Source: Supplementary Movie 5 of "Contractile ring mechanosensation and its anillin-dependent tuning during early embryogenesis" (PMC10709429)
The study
The authors film the first division of the C. elegans zygote in 4D and ask how the contractile ring, which closes off-centre in this cell, relates to movements of the cell cortex and to mechanical cues.

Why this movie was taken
It is part of the basic description of cortical movement during cytokinesis in control RNAi (empty vector) embryos. Green is endogenously tagged non-muscle myosin II (NMY-2::GFP), which marks the contractile ring and cortical myosin foci. Left panel, "surface": the equatorial cortex on the lagging side, the side where furrowing starts later. Right panel, "3D oblique view": a tilted view showing both the cell surface and the division plane. In the paper's figures anterior is left. Embryos were imaged uncompressed by spinning-disk confocal, 31 slices 1 µm apart, every 5.6 s. The sequence is replayed (label "replay x1"). No clock or scale bar is visible in the first and last frames; the overlaid grid is not explained.

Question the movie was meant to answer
How, if at all, do myosin foci on the lagging equatorial cortex move during ring closure, and how does this relate to the ring's position?

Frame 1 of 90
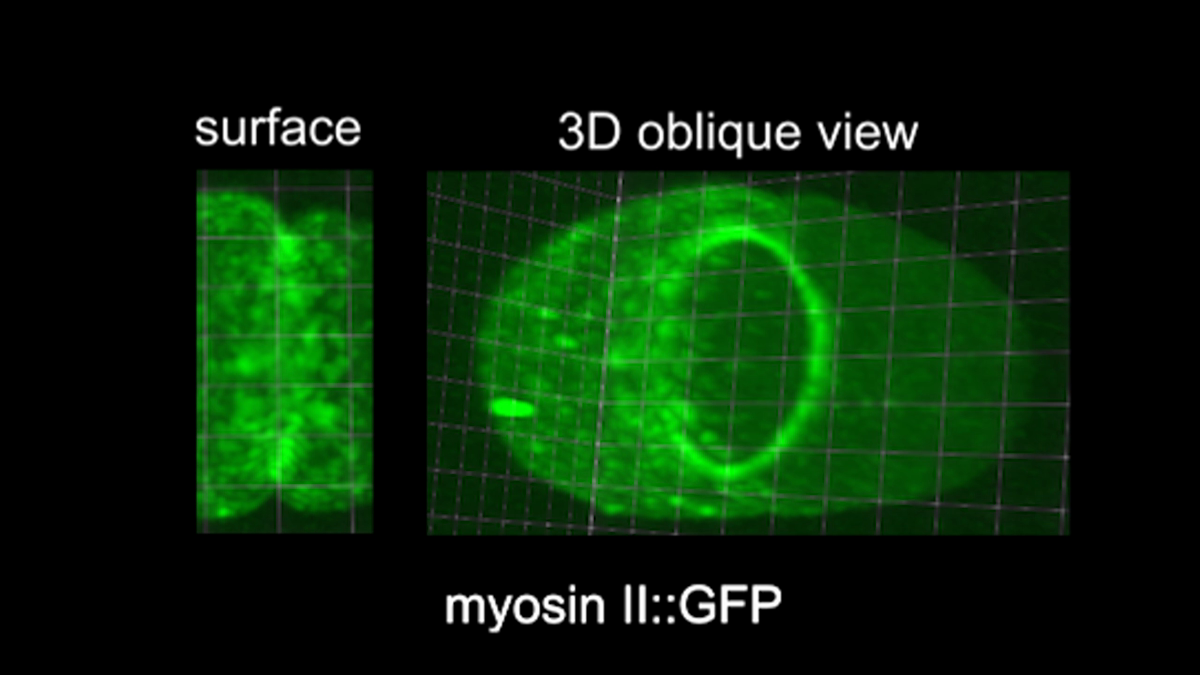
The one-cell C. elegans embryo is starting to divide, and its contractile ring is already assembled but unevenly built. The cell is wrapped in a thin actomyosin cortex under its membrane. In anaphase, spindle signals activate RhoA at the equator, which drives formin-dependent actin assembly and recruits and activates NMY-2. Myosin filaments pull on crosslinked actin, shrinking the ring and drawing membrane inward. In this zygote, one side of the ring usually leads and the other lags, so closure is off-centre. Because ring and cortex form one continuous contractile network, tension on the leading side could drag or stretch cortex elsewhere; the movie tests this by following myosin foci on the lagging equator.

Here NMY-2 forms a sharp, dense band around much of the ring, but on the lagging side the band breaks up into broad, patchy foci. Face-on, that cortex is likewise a mesh of foci with no continuous line across it, while myosin concentrates at the two indented edges, where furrowing has begun. The opening is still wide, so closure is early. Foci are plentiful on the anterior cortex, matching its known myosin enrichment, although the oblique rendering may exaggerate the dim posterior. The intense anterior spot is probably a polar body. One frame cannot show flow direction.

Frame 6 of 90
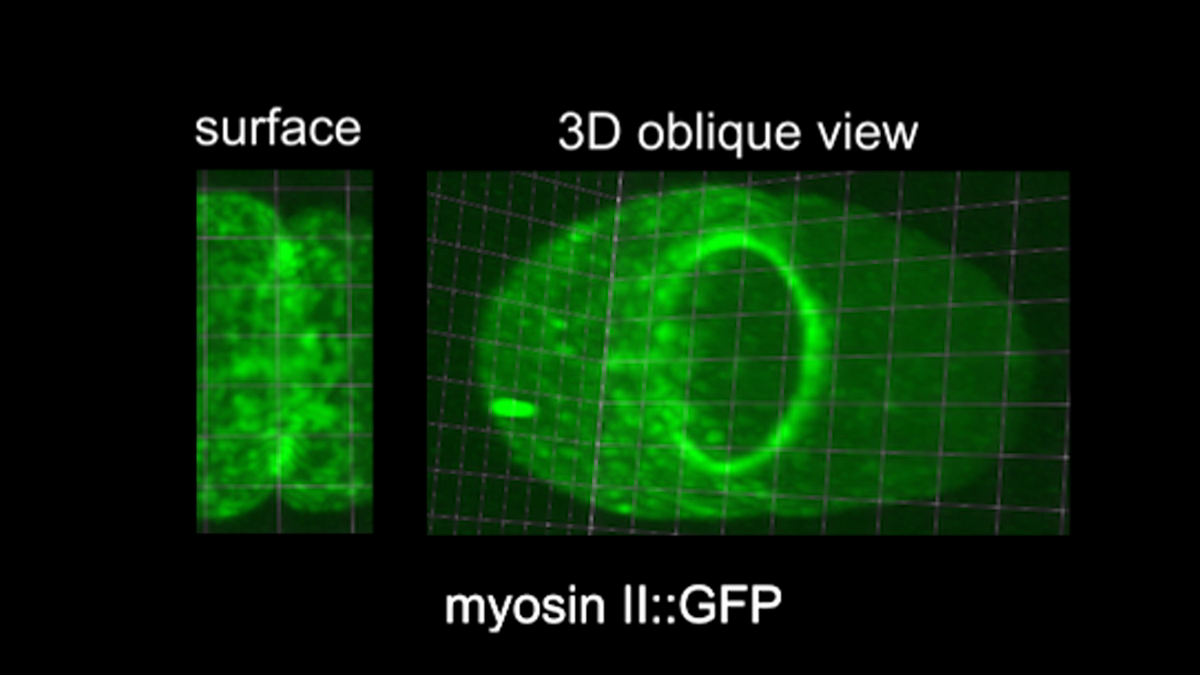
The ring is closing from its leading side, and the lagging cortex is already flowing along the equator. The dense NMY-2 band opposite the patchy cortex has moved inward and grown brighter, and both flanks have started to approach each other, while the lagging margin stays at the surface. The band's myosin signal rises by more than the few per cent its shortening could pack in, so new myosin probably joins it as well. In this zygote, the rise in ring myosin per unit length has been attributed to polar cortex being pulled into the ring [PMC6063732]. A furrow turning more edge-on would also look brighter.

The lagging equator still lacks a continuous band, but its foci shift together. Near one flank they move along the furrow line by about 2% of the cell's width, toward the middle of the lagging side. The movement fades with distance and reverses slightly beside the opposite flank, so myosin converges from both ends. This graded pattern fits cortex being drawn along as the ring shortens. A mid-lagging focus has also spread into a streak that crosses the furrow line.

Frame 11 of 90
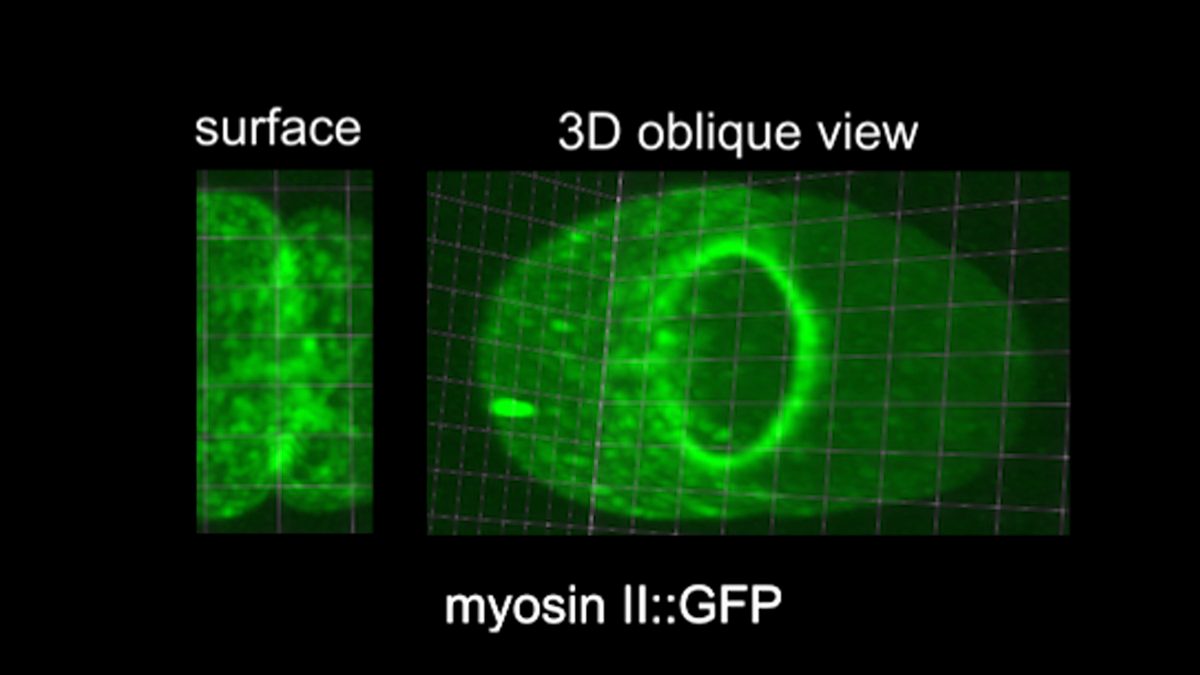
The ring is now shortening as a connected contractile arc: the leading band moves further inward, and the flanks joining it to the lagging side also draw toward each other, so the opening becomes both shorter and narrower. The lagging margin remains near the cell surface, so closure stays off-centre.

The lagging equator is becoming more ring-like. NMY-2 gathers along its margin, especially near one flank, where separate foci start to merge into a fuzzy strip continuous with the dense band. Face-on, too, myosin is more concentrated around the furrow line, though still patchy.

The shared flow along the equator continues. Foci beside the faster flank travel about 2.5% of the cell's width in this step, a bright focus nearer the middle travels about 1.5%, and myosin beside the slower flank moves slightly the opposite way. The foci keep their order while the gaps between them shrink, so the lagging cortex is being compressed along the ring's circumference. Foci posterior to the furrow also drift a little toward it. Flow therefore helps gather the myosin, while local RhoA-driven recruitment could add to it.

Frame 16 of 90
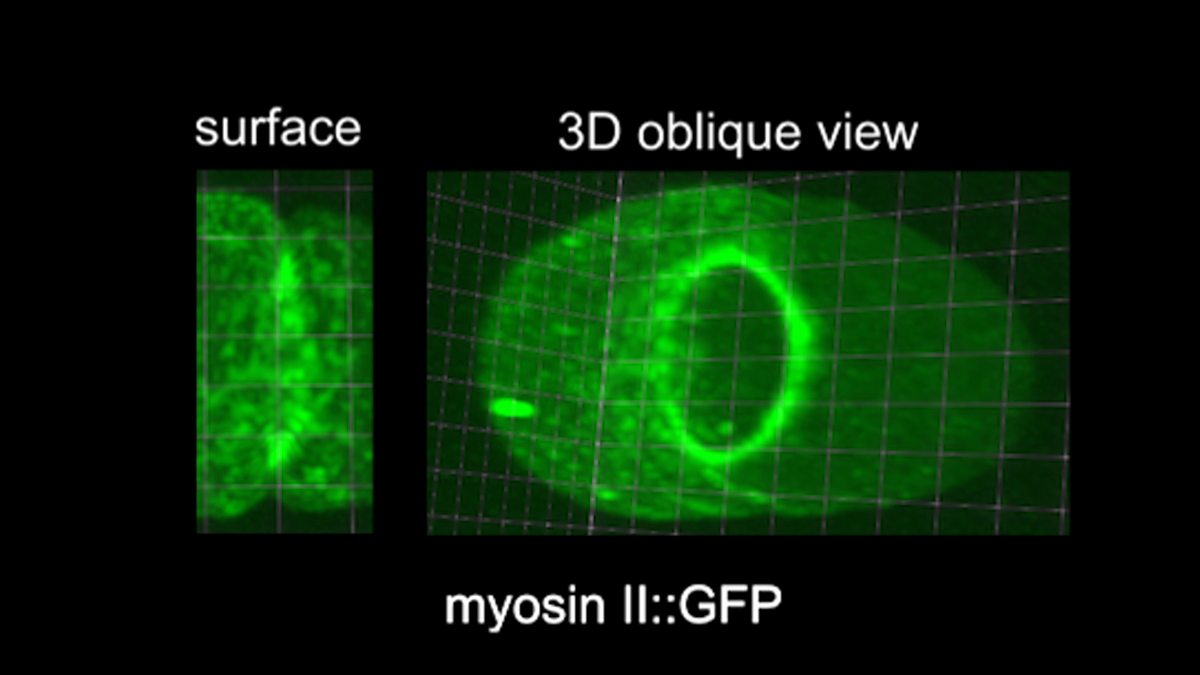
The lagging equator is now being built into the ring. NMY-2 that was scattered in foci has drawn into a fuzzy but nearly continuous strip, so the dense leading arc is linked around almost the whole circumference. Face-on, this strip is densest toward the two flanks and weakest midway between them, consistent with the ring organising inward from its already contracting arc.

Closure remains off-centre: the leading band and both flanks have moved further inward, while the lagging margin has barely left the surface. The leading band also carries a local thickening, suggesting that myosin is unevenly packed along it.

Flow along the lagging equator has sped up, to about 3% of the cell's width in this step near the faster flank, and it still dies away and slightly reverses near the slower one. The bright focus followed earlier has dimmed but remains visible face-on, carried about 2% of the cell's width in the same direction. Myosin posterior to the furrow also moves toward it, more than myosin on the anterior side. The cortex is thus converging both along the ring and, more weakly, across it, which can build the strip without excluding local recruitment.

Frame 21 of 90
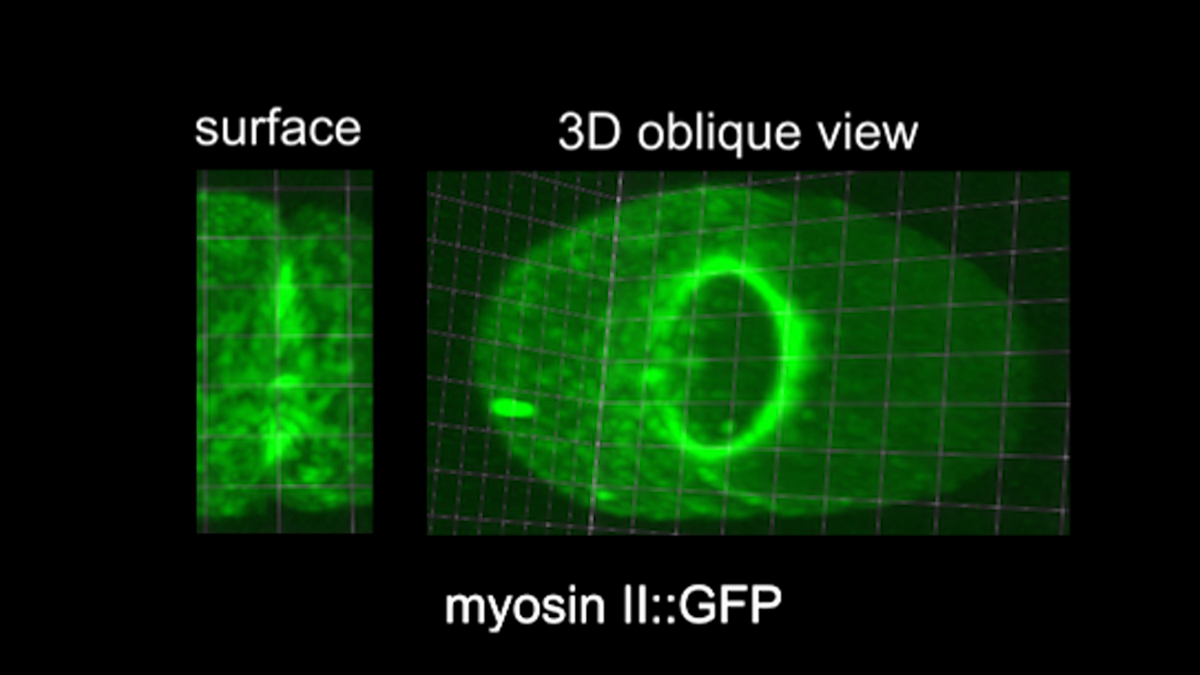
The ring keeps constricting off-centre while lagging cortex is carried along the equator and compressed. The leading band and both flanks take another step inward, but the lagging margin stays near the surface, so the opening shrinks without becoming centred.

A bright NMY-2 focus now stands out at the lagging margin, between the two flanks. It forms where the streak of myosin lying across the furrow line had been shortening. Total myosin along that streak hardly changes while the signal becomes concentrated at the furrow, so gathering of existing myosin probably makes the focus, with any local RhoA-driven pulse a smaller part. Weak stretches remain beside it, so the strip I called nearly continuous is better described as a chain of clusters.

Face-on, the band near the faster flank is narrower, and a smaller focus beside it has been carried into it. Myosin there moves about 3% of the cell's width along the equator in this step, while the cortex by the slower flank is almost still. Near that flank, short streaks of myosin fan out from the furrow line, where the flow slows and converges. They could be cortex aligned by tension or wrinkled by compression.

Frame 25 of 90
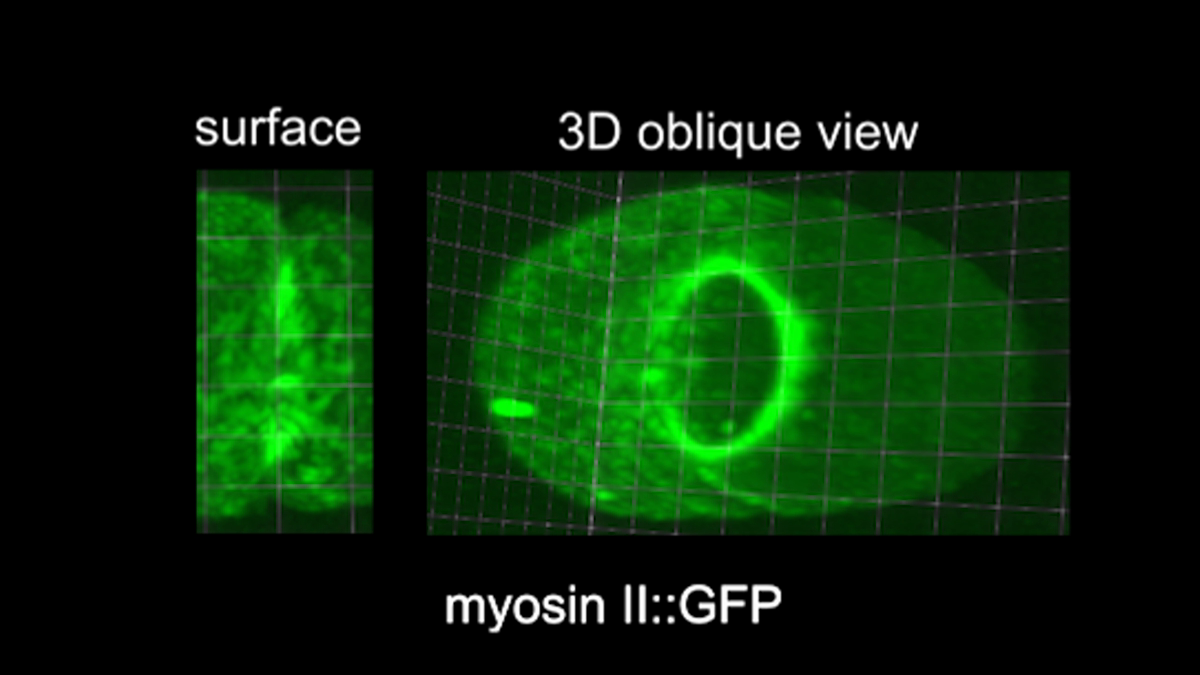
Neither the ring nor the lagging cortex visibly changed over this interval. The leading arc, the flanks, the bright NMY-2 focus on the lagging equator and even the small cortical foci all keep the same shape and place. Living myosin foci normally remodel within seconds, so such complete stillness means that one 5.6 s acquisition is being held on display, not that the ring has paused or the cortex has stalled.

The interval therefore adds nothing about closure rate or flow. The embryo remains at the stage already described: an off-centre ring, dense on its leading side, with a chain of clusters along the lagging margin and cortex converging on it along the equator. The bright focus is a good landmark for where that flow comes to rest between the two flanks.

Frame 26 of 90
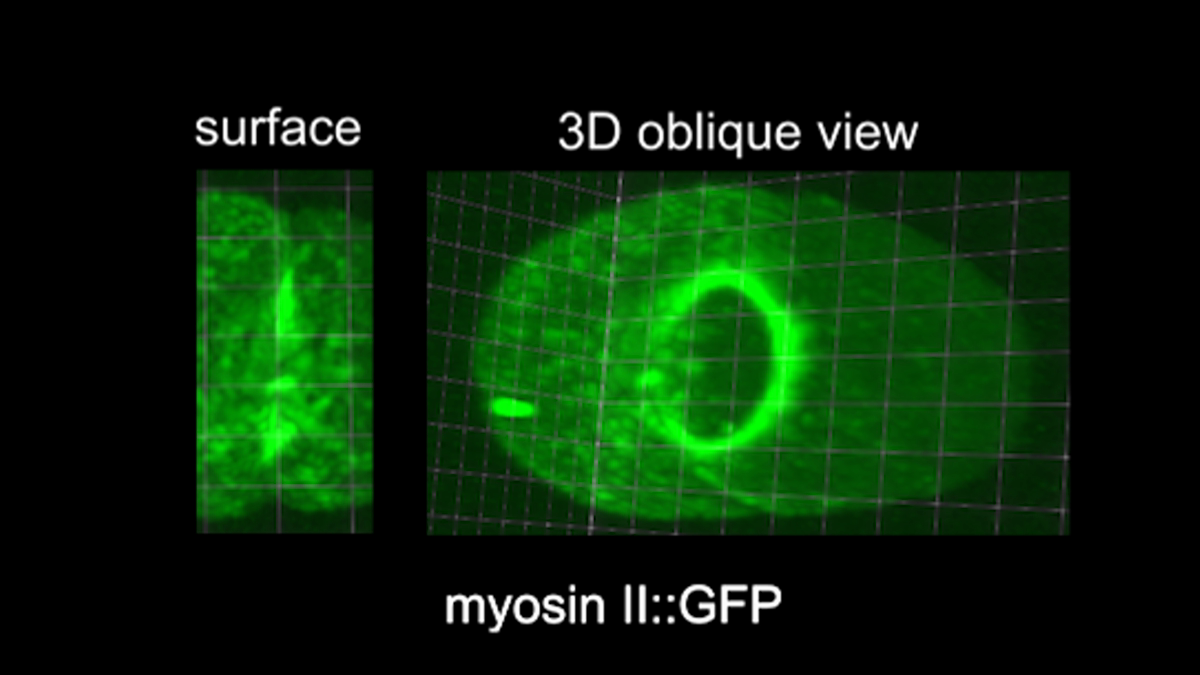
The ring takes another contractile step, again without its lagging side ingressing. The leading band moves inward and both flanks draw toward each other, one more than the other, so the opening becomes shorter and narrower. The NMY-2 band thickens on the leading side and at the more mobile flank. Its signal grows faster than its perimeter shrinks, so packing alone is unlikely to explain it; cortex drawn in from either side or further recruitment probably adds myosin.

The bright lagging focus survives the step and moves by about 1% of the cell's width or less along the furrow line, toward the less mobile flank, and slightly anteriorly. It sits where the shared flow is coming to rest. Between it and the more mobile flank, myosin moves the same way up to three times as far, and beyond it, beside the less mobile flank, myosin moves slightly in the opposite direction. The equatorial cortex is therefore converging along the ring and being compressed around a nearly stationary zone, which lies nearer the less mobile flank. Face-on, the myosin streak at the more mobile flank travels with this flow. Tension from the shortening ring is a likely cause, but the movie does not measure force.

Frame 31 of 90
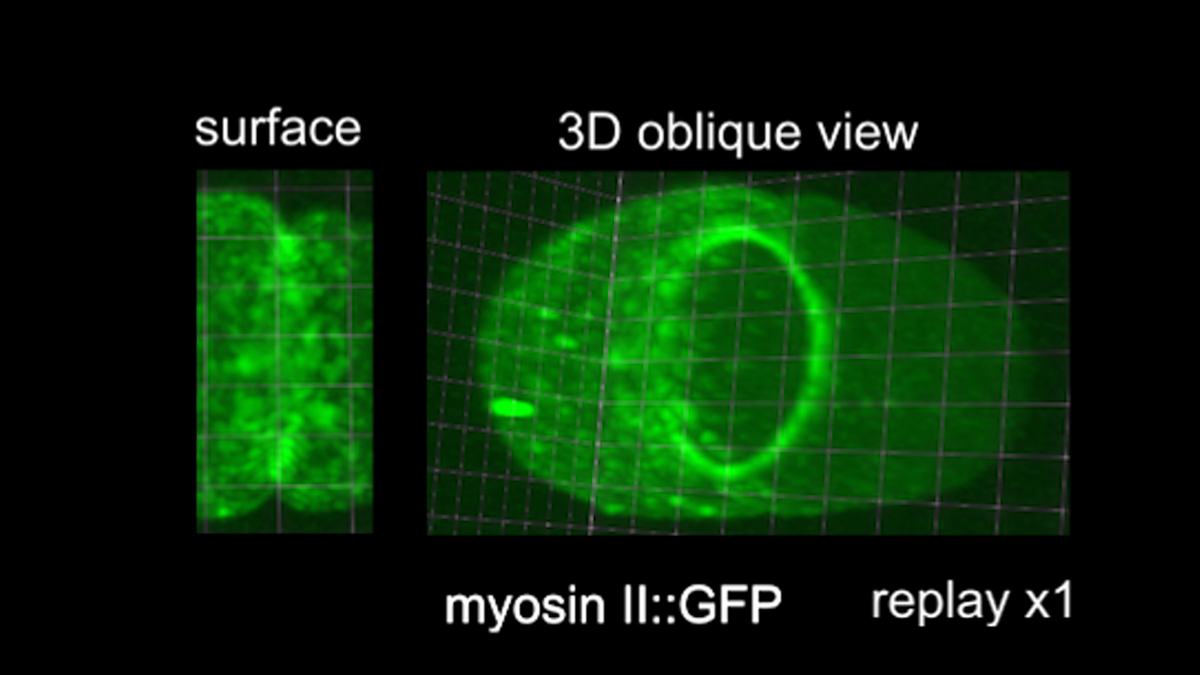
The ring has not reopened: the movie has restarted, so the cell is back in early closure, with a wide, thin NMY-2 band and an open, patchy lagging side. Actomyosin rings do not relax like this within one step.

The jump lets us compare start and end directly, 28 s apart. The presumed polar body sits in the same place, so the ring's displacement is not embryo drift. Over that time the leading band and both flanks moved inward, one flank about one and a half times as far as the other, while the lagging margin stayed near the surface. The flank-to-flank opening lost about 30% of its length. The band's signal per length about doubled, more than this shortening could supply by packing, so myosin was probably also added.

On the lagging equator, foci beside the faster flank had travelled about 13% of the cell's width toward the middle of the lagging side, those midway about half as far, and those beside the slower flank slightly the other way. The bright late focus has a forerunner here: a looser patch of myosin, anterior to the furrow line, that later stretched across it and then condensed there.

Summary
The embryo begins dividing with an unevenly built actomyosin ring. In this system, equatorial RhoA drives actin assembly and NMY-2 activation, and myosin pulling on crosslinked actin shortens the ring. Each five-frame display step is one 5.6 s acquisition; a clocked movie of the same embryo confirms this. At 0 s (frame 1), NMY-2 forms a dense arc on the leading side and scattered foci on the lagging equator. From the first step, the leading arc and both flanks move inward, and lagging foci flow together along the equator, fastest beside one flank. By about 22 s (frame 21), the lagging side is a chain of clusters with one bright focus condensed at the furrow line, and the flank-to-flank opening has shrunk by nearly a quarter. By about 28 s (frame 26) it has shrunk by about 30%, while the lagging margin stays near the surface, so closure remains off-centre. The arc's myosin signal per length about doubles, more than shortening alone would pack in, so myosin is probably also added. In this zygote, cortex pulled in from the pole sides has been proposed as the source [PMC6063732]. Frame 25 repeats a held image; frame 31 restarts the sequence. Completion of division is not shown.

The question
Yes, the foci move. On the lagging equator, myosin flows around the circumference, from the flanks toward the middle of the lagging side, that is, away from the advancing leading arc. Foci beside the faster flank travel about 13% of the cell's width in 28 s (2–3% per acquisition), those midway about half as far, and those beside the slower flank slightly the other way. The flow is quickest around frames 16–21. It converges on a nearly stationary zone nearer the slower flank, so the lagging cortex is compressed along the ring, and individual foci can be followed. A weaker drift toward the furrow appears mainly posterior to it. The flow accompanies an off-centre ring whose flanks travel with the neighbouring cortex. This fits cortex being drawn along as the ring shortens, but one embryo does not show whether ring position drives the flow or the reverse. A slow turn of the whole cortex could add to it, though not explain the reversal at the slower flank.

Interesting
First, the two flanks close unequally, one moving about one and a half times as far by frame 26, and the equatorial flow comes to rest nearer the slower one. The ring may be asymmetric around more than one axis, or some cortical rotation may be added to a symmetric closure; the tilted view may distort distances. Fairly sure of the inequality; measure end-on reconstructions from many embryos.

Second, short myosin streaks fan out from the slower flank in frames 1, 11 and 21, where the flow slows. They may mark cortex aligned by ring tension or by compression, or folded membrane. Moderately sure of the pattern, unsure of its cause; image F-actin and a membrane marker together, then cut the flank by laser and measure recoil.

Third, bright anterior foci fade into a smoother cortex between frames 1 and 21. Bleaching is an unlikely cause, because the posterior signal holds steady and the leading arc brightens. Myosin might flow toward the ring, or RhoA activity away from the equator might fall. Fairly sure of the fading, unsure of its cause; photoconvert anterior NMY-2 to test flow, and follow a RhoA biosensor.

